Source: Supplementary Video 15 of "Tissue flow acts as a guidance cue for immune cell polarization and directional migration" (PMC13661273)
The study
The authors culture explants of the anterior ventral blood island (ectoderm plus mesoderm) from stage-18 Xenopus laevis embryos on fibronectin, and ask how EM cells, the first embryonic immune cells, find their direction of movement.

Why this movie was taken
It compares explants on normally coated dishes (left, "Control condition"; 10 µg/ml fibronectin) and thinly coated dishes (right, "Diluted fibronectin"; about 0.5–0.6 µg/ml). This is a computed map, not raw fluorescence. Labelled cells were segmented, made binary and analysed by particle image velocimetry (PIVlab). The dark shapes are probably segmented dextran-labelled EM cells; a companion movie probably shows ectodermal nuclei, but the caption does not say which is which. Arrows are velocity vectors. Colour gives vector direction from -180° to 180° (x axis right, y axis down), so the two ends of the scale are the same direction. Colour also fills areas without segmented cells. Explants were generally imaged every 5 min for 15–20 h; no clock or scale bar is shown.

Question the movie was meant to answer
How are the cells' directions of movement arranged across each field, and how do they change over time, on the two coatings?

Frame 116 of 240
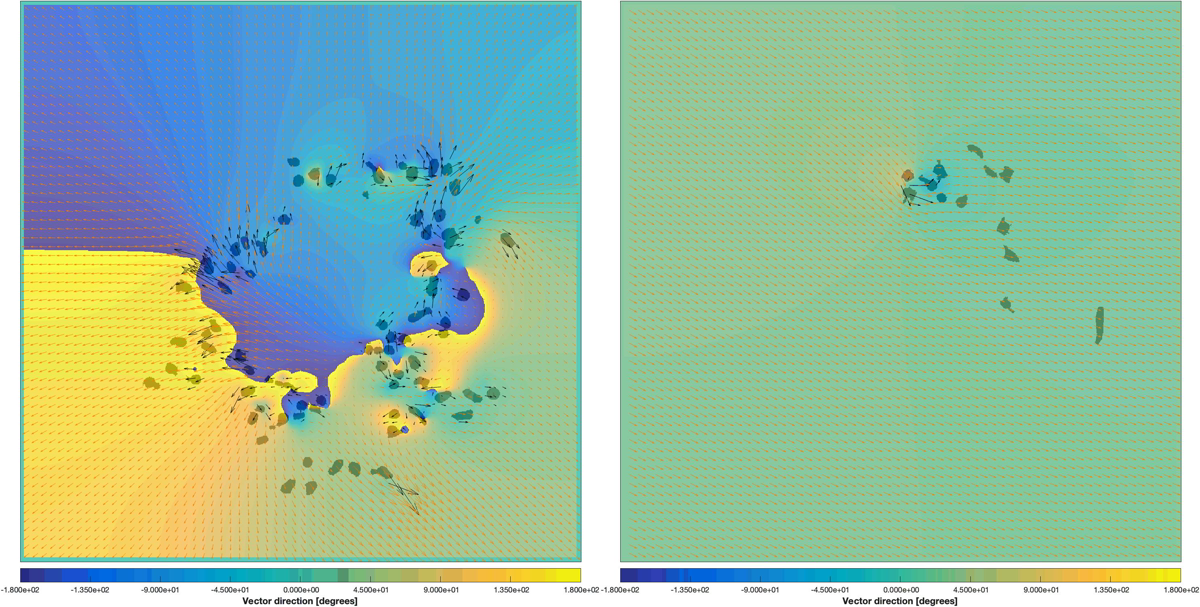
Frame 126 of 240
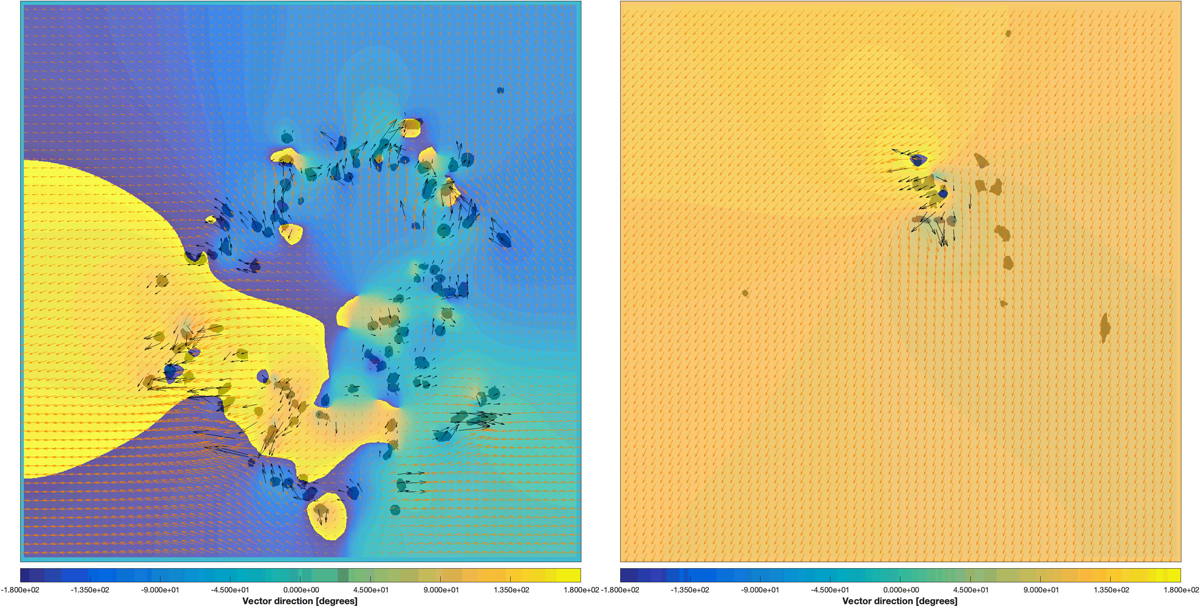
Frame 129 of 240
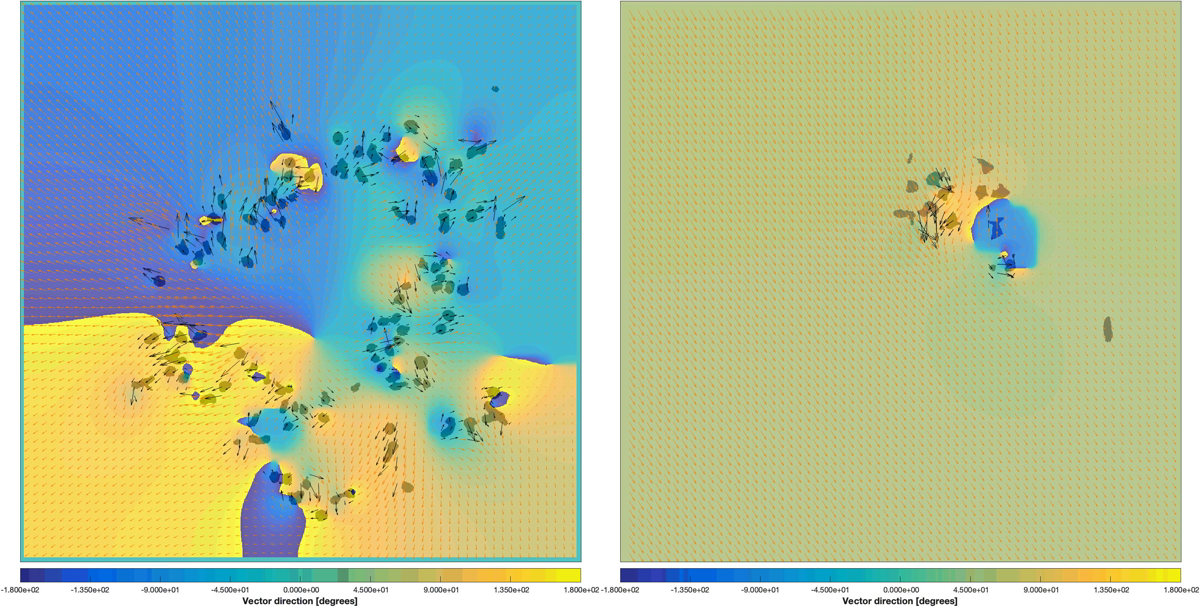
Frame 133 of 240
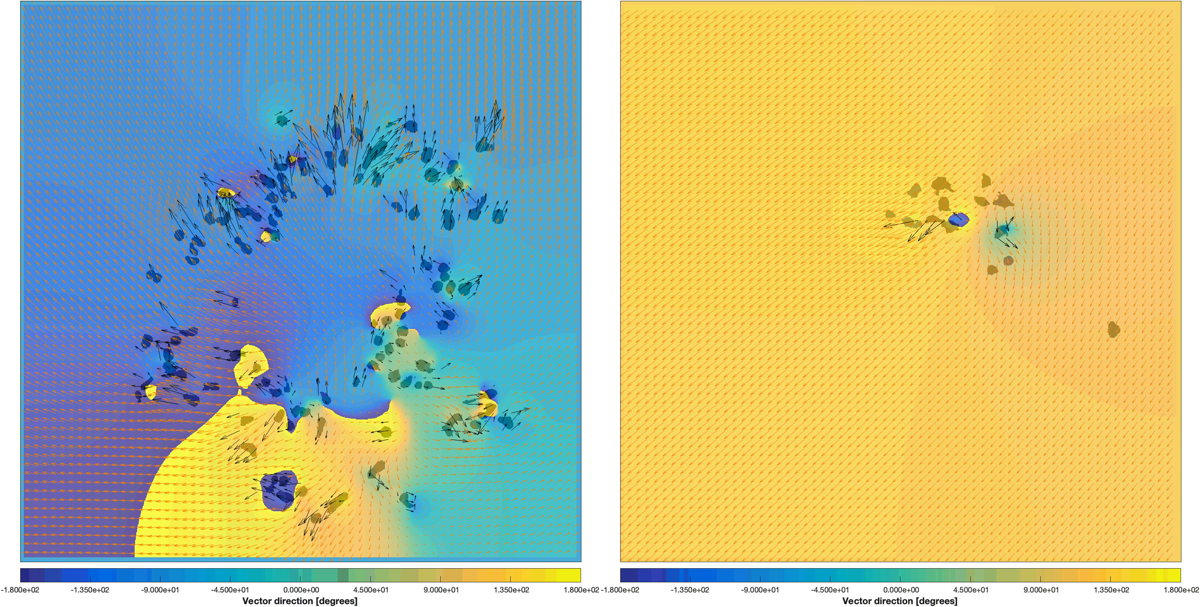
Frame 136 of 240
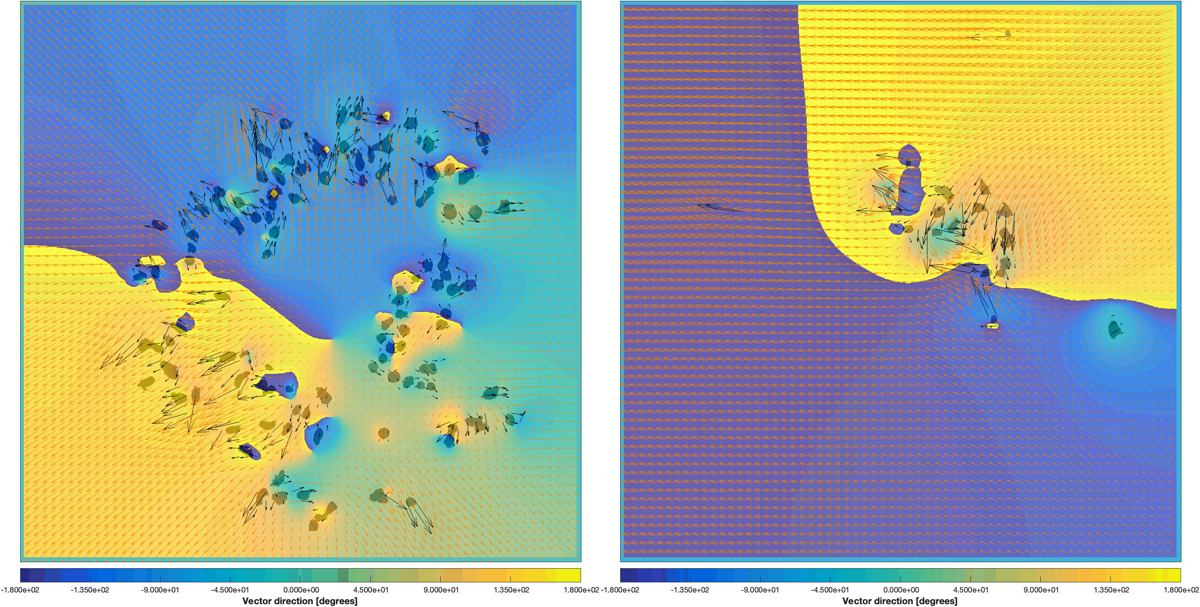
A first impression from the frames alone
Outward movement holds as density changes, and order is poorest where cells are most crowded. Cells keep gaining distance from the centre at a steady pace while the ring thins on the left and upper rim. Sparse sectors recover order (233, 240), while the dense upper right remains mixed. If cell-cell repulsion alone set direction, order should weaken as spacing grows. Inference: a long-range or tissue-linked cue supplies the bias, and contacts mainly add noise. Alternatively, cells keep a polarity acquired earlier.

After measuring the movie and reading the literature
Crowding barely affects immune cells' outward path
In one frog tissue explant, early immune cells keep drifting outwards whether crowded or well spaced, and the one disordered crowded patch lies over skin tissue that is also moving irregularly, so crowding cannot be blamed for the disorder.

Three limits first. Whether crowding or the ectoderm disorders the upper-right patch was not separated. The regression rests on one explant. Figure images could not be opened.

The first reader saw embryonic myeloid cells keep moving outwards as the ring thinned, with the worst order where cells were crowded, and inferred a tissue-linked cue with contacts adding noise. The first half holds; the second is weak.

I tracked the dark shapes. Outward bias is positive in 24 of 24 sector-by-time bins from frame 115 to 240, though it declines from 0.56 to about 0.4. Edge-safe outward speed stays near 1.1-1.2 px per frame after a peak of 1.44. Widely spaced cells keep the bias (0.40 [0.27,0.47]), as they do in 3 of 3 other explants with a whole sheet and not in 1 of 1 fragmented explant.

Crowding matters little. Order is non-monotonic across neighbour number; away from the edge it falls from 0.57 to 0.40, less with another centre. The adjusted effect is small and negative, and a planted loss was detected. Other explants show no consistent trend. The sparse left does not recover. The upper right is less ordered over 30 minutes in frames 190-215, but matches the left in 215-240, where only single steps stay poor. Two sparse sectors are as disordered. The ectoderm under the crowded patch is also disordered and, late, spreads at half speed.

The nuclear movie allowed the regression the reader asked for; the control panels appear to be one explant. With radial direction and common motion removed, EM sideways heading follows nearby ectoderm (r=0.114 [0.091,0.140]), not rotated positions. This explains little variance and shows no 5-minute delay. Nearest-neighbour direction adds nothing measurable in the joint fit, although its raw cosine is slightly positive in every spacing bin, so minor repulsion remains open. Sideways heading is barely remembered after 30 minutes, though a fixed outward polarity would escape that test.

Cause is not shown here. The paper already makes the main claim through flow correlation, free-cell controls, low fibronectin and optogenetics, and reports a flat EM radial velocity. I found no EM-density analysis in the passages read. Drosophila haemocytes, which disperse by contact repulsion, are the nearest contrast.

What is left is a modest supporting measurement and a caution: this crowded patch should not be read as contact noise.

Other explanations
1. Contact repulsion alone, about 5% as sole cause; a minor contribution is open. FOR: mean cosine with 'away from nearest neighbour' is positive in all four spacing bins (0.06, 0.06, 0.07, 0.14; all lower bounds >0), and cells with no neighbour within 45 px have slightly less outward bias (0.38) than cells with 3-4 (0.49). Geometry of a ring around a centre can produce the former. AGAINST: the cosine does not grow with proximity; sideways and outward neighbour terms have intervals that include zero (0.014 and 0.010). Unlabelled or missed cells blur this test.

2. Polarity kept from earlier, about 5-10%. FOR: a uniform outward polarity would not show in the sideways test. AGAINST: radial-removed heading correlation is 0.06 at 30 and 60 min, 0.09 at 90, 0.02 at 2-3 h. Long-lag heading agreement (0.20) is only slightly above the 0.16-0.17 a shared radial bias predicts.

3. Soluble attractant, about 5%. AGAINST: the paper's flushing, apyrase, CSF1R antibody and PTX tests. Bound cue: open; heparanase reduced speed and persistence; counted within the sheet-linked reading.

4. Mapping artefact behind the 'mixed' upper right, about 40% as contributor. FOR: shapes merge; colour flips at +/-180 degrees; colour fills empty space. AGAINST: tracked EM cells show a 6-frame deficit in frames 190-215, and nuclei there are disordered too.

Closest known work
Nearest: PMC13661273 (source; opened in large part). Same explants, same cue, same flat outward pace. Left as new: a measurement that outward bias depends little on EM spacing, and that the crowded patch coincides with poor ectoderm flow. PMC4398973 (opened by keyword passages): Drosophila haemocytes need contact inhibition for dispersal and spacing; same question in another embryonic macrophage, but there repulsion patterns the cells, whereas here neighbour position predicts little. PMC4761371, PMC4509518 (openings only): contact-inhibition reviews. PMC12889812 (abstract only): zebrafish neutrophils in epithelium; contact mechanics, not flow. Searches: checks.

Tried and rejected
Stage jitter as the source of EM-ectoderm agreement: common motion removed, r did not fall. Centre choice: four centres keep the outward bias; the density slope shrinks with one. Video 13 as the same explant (dark lump upper right): map correlation 0.12-0.29, inconsistent offsets, not accepted. Video 20: nuclear maps correlate up to 0.61, which ring shape could give; not claimed. Duplicate frames: only 1-9 on the empty control side. Diluted side of the main movie: 16 tracks of 30+ frames, not tested for density. My earlier statement that the upper-right deficit exists only frame to frame: withdrawn. Not run, no calls left: within-patch density against flow, per-frame scores at 233 and 240, a count of tracks with net outward displacement, tracking of Video 20.

